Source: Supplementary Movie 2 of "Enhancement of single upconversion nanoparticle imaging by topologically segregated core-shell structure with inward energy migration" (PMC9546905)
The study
The authors make upconversion nanoparticles about 17 nm across, which absorb near-infrared light and emit visible light. They vary how the ytterbium (absorber) and erbium (emitter) ions are arranged in core and shell, measure the brightness of single particles, and try them as tracking probes in living cells.

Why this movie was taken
It is one of two example tracking movies. Living U2OS cells (human cancer cell line) were incubated for 4 h with silica-coated particles (erbium-doped core, ytterbium shell, inert lutetium outer shell), washed, and imaged by wide-field microscopy with 976 nm excitation. The single grey panel shows particle luminescence; no cell structure is labelled. Green asterisks and coloured lines are not explained; they are presumably the current tracked positions and the accumulated paths, with colours probably only separating tracks. The printed clock runs from 0.2 s to 599.2 s in the usable frames; the paper states tracking at 10 frames per second, but many of the file's frames are repeats. Scale bar 5 µm.

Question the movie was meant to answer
Can single particles be followed over a long time in living cells, and how do they move?

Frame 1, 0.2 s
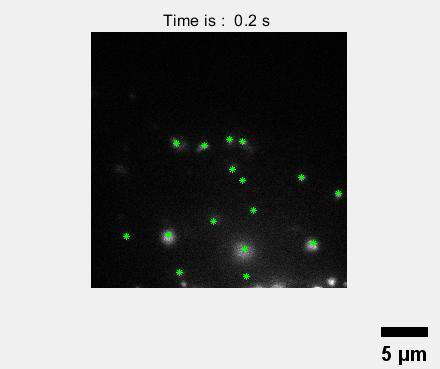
The cell here is a living U2OS cancer cell that has had four hours to take up silica-coated upconversion particles, and the particles are the only thing that glows. In other cultured cells, silica particles of this size usually bind the plasma membrane, enter by endocytosis and collect in endosomes and then lysosomes. Dynein and kinesin haul these vesicles along microtubules in bursts, and between runs the crowded cytoplasm and cytoskeleton hold them in place, so they jiggle locally. A particle's path should therefore report the behaviour of whatever carries it: directed runs, confinement or free diffusion. Erbium emission does not bleach readily, which should allow the same cargo to be followed for minutes.

At the start, 16 positions are marked and no paths have accumulated, so motion cannot yet be judged. Dim, compact spots lie beside a few much brighter, broader ones. The dim spots could be single particles, while the bright ones are probably several particles sharing a vesicle or an aggregate, with defocus adding to the widest halo. The field is about 27 µm across, roughly part of one spread cell, and its particle-free region could be nucleus, thin cytoplasm or space outside the cell. Without a membrane or organelle label, surface-bound and internalised particles also look alike.

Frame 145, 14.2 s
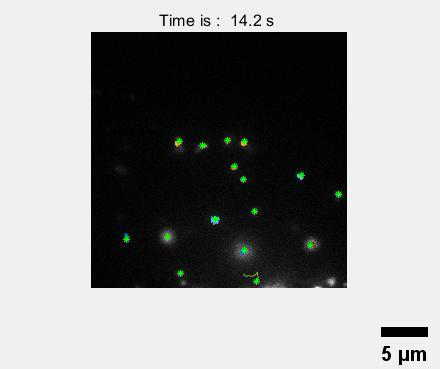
Most of the particles are being held in place, with one apparent exception. Fifteen of the 16 marked positions stay within roughly half a micrometre of where they began. One near the middle fills a compact patch just under 1 µm wide within a few seconds and then keeps retracing it. Bounded wandering like this fits cargo caged by cytoskeleton, tethered to a microtubule without net pulling, or stuck at the membrane, although localisation error inflates the jiggle of dim spots. The large bright clusters also stay put.

The exception, beside the lower cluster, is already more than 1 µm away by 1.2 s, after a wavy path and a sharp turn that together exceed 2 µm. That is over 2 µm/s, faster than the roughly 1 µm/s usual for motor-driven vesicles in other cells, so a short microtubule run is possible but a false link to other dim light is more likely. Its marker then stays frozen, about 0.6 µm from the edge of the field, while the others keep jittering, so tracking was probably lost there rather than the cargo pausing.

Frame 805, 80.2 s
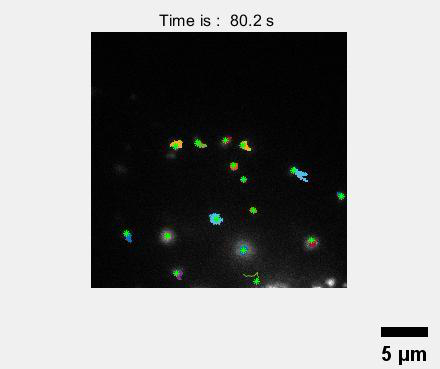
The cargoes are now separating into different kinds of confinement. The particle on the right flank shuttles along one slanted axis, reversing at least twice and filling a streak almost 2 µm long with a side branch. Its net shifts are only about 1 µm in 11 s, so this is not a sustained run. A vesicle on a microtubule pulled alternately by dynein and kinesin would do this, but so would passive diffusion in an elongated gap or a tether on a swaying filament.

The central particle instead scatters evenly over a rounded patch that has widened slowly to about 1.4 µm. It steps as far in one second as in twenty, so it is either rattling very fast inside a tight cage or mostly showing position error; the slow widening needs no loosening cage, because rare outliers accumulate in the trail. In the upper row, two cargoes smear over a little more than 1 µm, and a third has crept about half a micrometre. Nearby spots and the bright clusters barely move, so stage drift cannot explain these differences.

The lower marker has stayed frozen for another 66 s, strengthening the case for lost tracking.

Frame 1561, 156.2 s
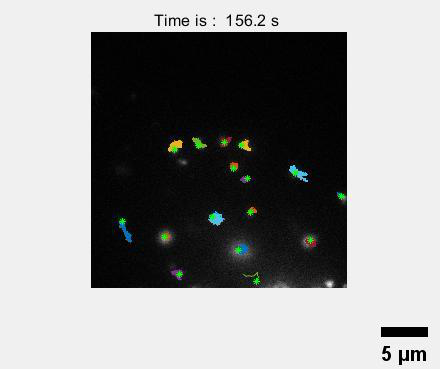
The cargo on the left flank shows stop-and-go transport. It advances nearly 1 µm in about 26 s, rests for roughly 25 s, then creeps another 0.4 µm the same way, leaving a narrow track about 2.5 µm long. Averaged over such intervals this is far slower than a free motor run, so short pulls with stalls in crowded cytoplasm are likely, though a slowly sliding filament or membrane patch could also carry it.

An untracked particle beneath the upper row creeps about 1.4 µm in nearly the opposite direction. Opposing movements cannot be stage drift, although shared shifts of about 0.2 µm could be.

The right-flank cargo has stopped shuttling and jitters near one end of its streak, which weakens the idea of steady back-and-forth pulling or a springy tether; it probably switched between two holding sites. The central particle keeps refilling its patch, so nothing there has changed.

The particle at the right edge is slowly sliding out of view: its marker freezes at about 112 s, roughly 0.6 µm from the edge of the field, while its light moves on past the marker. The other tracked spots, apart from the long-frozen lower marker, remain followable and bright after two and a half minutes.

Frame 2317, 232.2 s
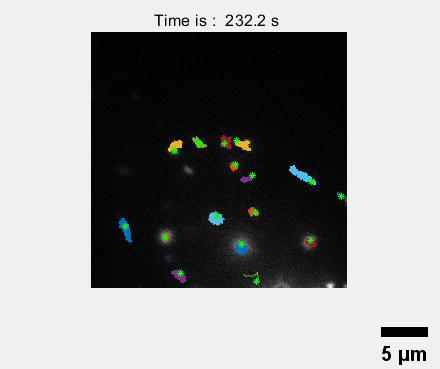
Two cargoes are moving back and forth along narrow paths, so the guide seems to outlast any one direction of travel. The right-flank cargo has left its holding site, moves almost 2 µm over 25 s, slips back, then goes farther, extending its streak along the same axis to over 3 µm. This corrects my switch between two holding sites: a longer linear route fits better. The left-flank cargo reverses about 1.5 µm along its own track by 206 s, then recovers roughly 1 µm, so its earlier one-way progress was only one phase. Opposing dynein and kinesin pulls on a microtubule could do this, but so could diffusion in an elongated channel.

The central cargo still scatters over its rounded patch. Near the upper row one small particle shifts almost 1 µm between 210 and 214 s, perhaps slipping from a trap, while another creeps about 0.6 µm steadily through the interval. The lower-left cargo darts about 0.8 µm away near 180 s and returns. The untracked particle continues creeping by about 1 µm, and the broad central cluster creeps about half a micrometre. The two compact bright clusters stay put, arguing against drift. The right-edge particle has almost passed out of the field, leaving its marker behind.

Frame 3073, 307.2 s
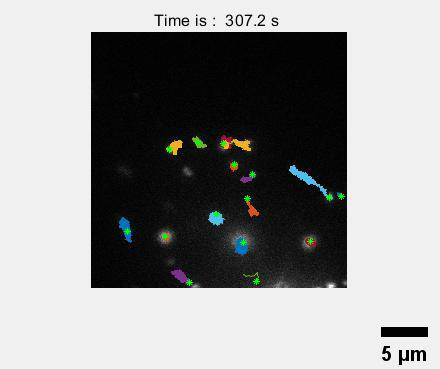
The right-flank cargo now makes its longest excursion, about 2.5 µm net. It lingers near its old end, advances roughly 1.6 µm in 12 s, then creeps on in smaller steps, taking its whole path past 5 µm. The new stretch is thin and gently curved, as a single pass would leave. Motors pulling a vesicle along a microtubule would do this, but even the fastest five seconds average only about 0.2 µm/s, so diffusion in a channel or a dragged filament is not excluded.

The left-flank cargo reaches one end of its track by 257 s, then reverses about 1.5 µm, so its route persists. The spot right of centre, confined for almost four minutes, creeps 1.7 µm away in a tail that slows. The lower-left one shifts about 1 µm after 244 s, but its marker freezes at about 270 s near the edge of the field while light remains beyond it, so its later path is unknown. The broad central cluster creeps another half micrometre. Their different directions suggest local release or pulling, not drift.

In the upper row, one marker jumps onto its neighbour by 257 s. The two cargoes may have met, but a false link is at least as likely. The central patch is unchanged.

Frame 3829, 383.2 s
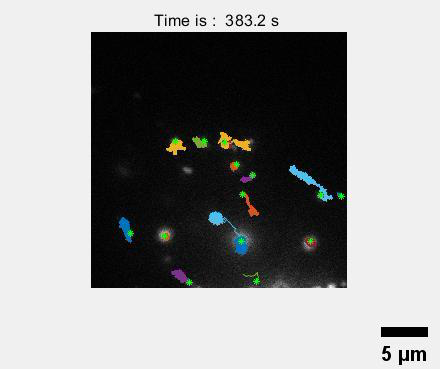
The central marker leaves its patch after almost six minutes, in a jump so fast that mislinking is the likelier cause. Still at the patch edge at 345 s, it covers about 2 µm in the next second and by 347 s shares the marker of the broad bright cluster, roughly 3 µm away. A motor-driven run ending in docking or fusion is possible, but no other cargo here has averaged more than a fraction of this speed for even a few seconds. The cluster does not brighten detectably afterwards, although one dim spot would add little, and it had been creeping this way before the marker arrived. The overlay hides whether luminescence remains in the old patch.

That caution has a precedent: in the upper row, a faint unmarked spot shows by about 335 s beside the site one marker abandoned by 257 s, so a false link there is now more likely than a meeting.

The right-flank cargo backs up about 1.2 µm along its route by 320 s, returns most of the way by 345 s, then lingers near the far end, so the guide remains reversible. The upper-left cargo drifts about 1.5 µm across and partly back, while the spot right of centre creeps another 0.6 µm, still slowing.

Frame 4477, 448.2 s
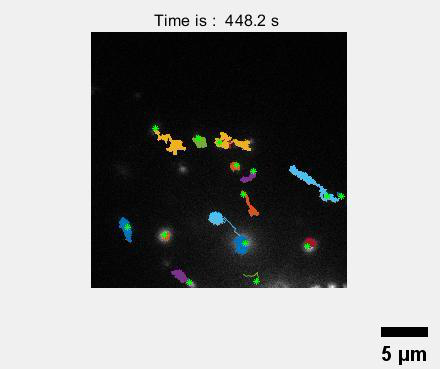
The upper-left cargo leaves the area it had wandered in for more than six minutes, travelling about 2.5 µm in stages. It covers roughly 0.8 µm in the first 11 s, creeps slowly until 437 s, then moves another 1.2 µm by 448 s. Its stepped trail argues against one false link and suggests repeated pulls between stalls, as in motor transport through crowded cytoplasm; loosening traps or a dragged filament could look similar.

The right-flank cargo pushes about 1 µm past its old end by about 410 s, taking its route past 6 µm, then backs away by over 1 µm. It passes the abandoned right-edge marker, but that marker's own particle left the field minutes ago, so this is a reversal near the limit of its route, not a meeting of two cargoes. The left-flank cargo returns about 0.7 µm along its established route.

The compact bright cluster on the right creeps about 0.3 µm over the interval, so even large cargo is not rigidly fixed. The central pair still shares one marker, which cannot distinguish docking from mislinking.

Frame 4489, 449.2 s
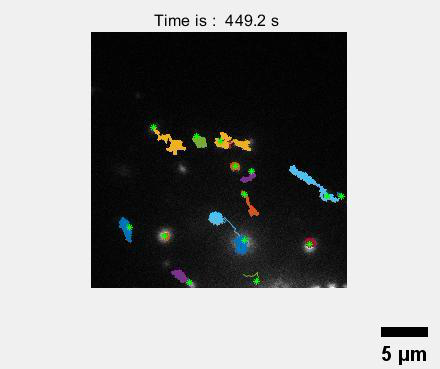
No cargo makes a clear run in this second; the carriers mostly jiggle where they were. The upper-left cargo's marker moves about 0.2 µm farther along its outward path. That could be another small pull, but it is no larger than the shifts of caged neighbours and of the bright clusters, which point in different directions. These steps come in units of roughly 0.2 µm, probably the tracker's position grid, so thermal rattling inside a cage and localisation error cannot be separated here.

A motor moving freely at about 1 µm/s would have carried a vesicle well beyond this jitter. The right-flank cargo instead holds its place near the far end of its route, so it is resting between movements. The compact bright cluster on the right is still offset from its older path although its marker has hopped back about 0.3 µm, so this hop is not evidence that the cluster has returned.

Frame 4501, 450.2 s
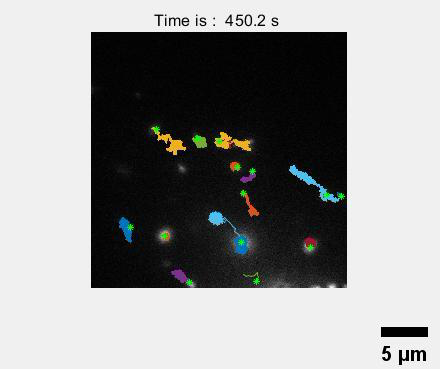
The carriers are still being held locally, and no cargo makes a clear run in this second. The upper-left cargo's marker slips about 0.3 µm back along the path it had been extending, undoing the previous second's small advance. That advance is therefore better read as rattling or localisation error than as another motor pull, although a brief backward slip under opposing motors would look the same. Its new position, more than 2 µm from its old patch, is otherwise kept.

The compact bright cluster on the right supports the same caution: its marker returns to the offset position while the luminescence itself hardly moves, so the earlier hop was positional noise. The marker on the broad central cluster jumps nearly 0.5 µm without a matching shift of its halo, so uncertainty there is larger, probably because the source is wide or defocused. The right-flank cargo remains at rest near the far end of its route.

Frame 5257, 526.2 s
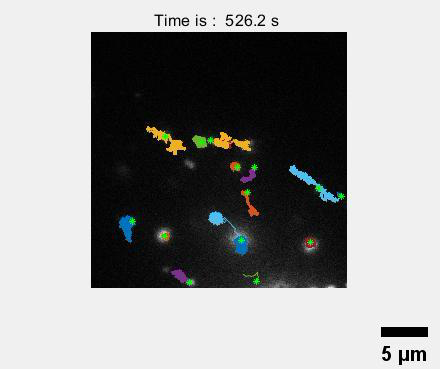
Two of the long-range cargoes turn back along routes they had already taken, which supports persistent two-way guides. The upper-left cargo first pushes nearly 1 µm past its old limit by 468 s, then by 488 s has retreated about 1.7 µm from the new tip, and it holds there almost still. The right-flank cargo lingers until about 488 s, backs up about 1 µm by 500 s and rests again. Move-and-hold steps like these fit opposing dynein and kinesin pulls on a microtubule, although rebound of a tether or a dragged filament could also reverse them.

The left-flank cargo advances another 1 µm by about 504 s, just past its old end, and now wanders sideways as well, broadening that end of its track, so its guide may be a loose corridor rather than one fixed filament. The untracked particle creeps nearly 1 µm in small steps, as slowly as before.

One upper-row marker ends nearly 1 µm closer to its neighbour; given the earlier false link there, this is not yet evidence of a meeting.

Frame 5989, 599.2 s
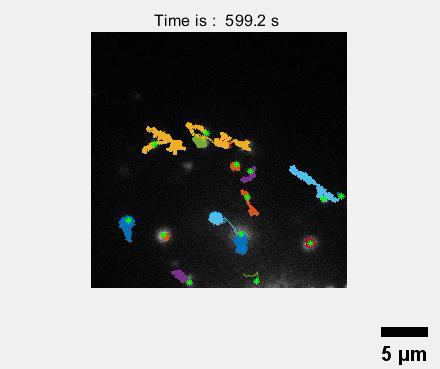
Two upper cargoes break from their earlier areas, so a single persistent guide no longer explains their motion. The upper-left cargo leaves its old streak near the middle and travels about 3 µm along a new side branch between 550 and 587 s, then returns over 1 µm by 599 s. A vesicle switching microtubules could do this, as could diffusion along another gap; the staged advance favours pulling. This corrects my picture of a fixed two-way route for this cargo.

In the upper row, a marker crosses its neighbour's patch, covering about 2 µm in 5 s, and ends up about 2.7 µm away by 538 s. It pauses for 20 s, then comes back about 2 µm in steps along a separate arc. Those steps suggest a real moving particle, but from about 529 s the neighbour's marker has merged with it, so the mover could be the neighbour, escaped and relinked. Faint light beside the old patch from about 560 s suggests that another cargo stayed there unmarked.

The right-flank cargo slips over 1 µm into its side branch, whereas the left-flank cargo stays at its broad end. After ten minutes the 16 markers occupy 13 sites, ten of them still moving, though luminescence alone cannot prove single particles or identify their carriers.

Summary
Living U2OS cells probably carry these particles in endosomes or on the membrane; nothing labelled shows which. The particles mostly jiggle in confined areas, with occasional longer excursions. At 0.2 s, 16 positions are marked. By 156.2 s most have filled patches about 1 µm wide, while the left- and right-flank cargoes follow elongated tracks. The right-edge particle slides out of the field between about 112 and 250 s, leaving a frozen marker. The right-flank cargo goes back and forth, lengthens its route past 5 µm by 307.2 s and past 6 µm by about 410 s, and later retreats partway. The spot right of centre creeps away after almost four minutes of confinement. At about 346 s the central marker jumps some 3 µm to the broad bright cluster within two seconds, probably a false link. From about 383 s the upper-left cargo leaves its patch in stages, turns back, then enters a side branch between 550 and 587 s. The compact bright clusters move by only about half a micrometre, so drift cannot explain the long tracks. Motor pulling with stalls fits the staged, reversible movements, but diffusion in channels and dragged filaments remain possible.

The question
The movie answers this partly. Several bright spots can be followed for ten minutes without fading out: the right-flank, left-flank and upper-left cargoes still have moving markers at 599.2 s. The 16 markers end at 13 sites, because central and upper-row markers coincide, and three are frozen about 0.6 µm from the field's edge (from about 1, 112 and 270 s), so ten sites are still followed. Movement is mainly confined jiggling (156.2 s, and 449.2 s, when no run occurs), with slow, intermittent, sometimes reversible excursions (383.2 and 599.2 s). For the four long-range cargoes the mean squared displacement rises in proportion to time between 5 and 40 s, as in random wandering, whereas the travelling particle in the companion movie rises much more steeply. This fits the paper's label of less directional tracking, but rapidly alternating motors could look the same. The movie cannot show that each spot is one particle, or whether motors cause the movement; that needs brightness calibration and labelled carriers.

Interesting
1. The right-flank cargo repeatedly retraces one route, and the upper-left cargo later takes a side branch (550–587 s). A vesicle could be reversing on one microtubule and switching at a crossing; purified vesicles carrying both dynein and kinesin do run, pause and reverse (PMC10662051). I am moderately confident of the routes, less of the cause. Label tubulin and lysosomes, then depolymerise microtubules or inhibit dynein; channel diffusion should survive dynein inhibition.

2. The spot right of centre stays confined for almost four minutes, then moves 1.7 µm, slowing as it goes. Its tether or cage may have loosened, or a motor may have engaged. The movement is fairly certain, the mechanism a guess. Image actin and microtubules together and test whether actin disruption shortens confinement.

3. The broad central cluster's halo creeps about 1 µm, mostly between 190 and 310 s, while the compact clusters stay put. This happens before the central marker joins it at about 347 s, and no brightness gain follows, so docking is not supported, although one dim spot would add little. A large vesicle or a membrane-bound aggregate may be dragged slowly. Check raw frames for light left in the old central patch, and use two-colour particle batches to test fusion.

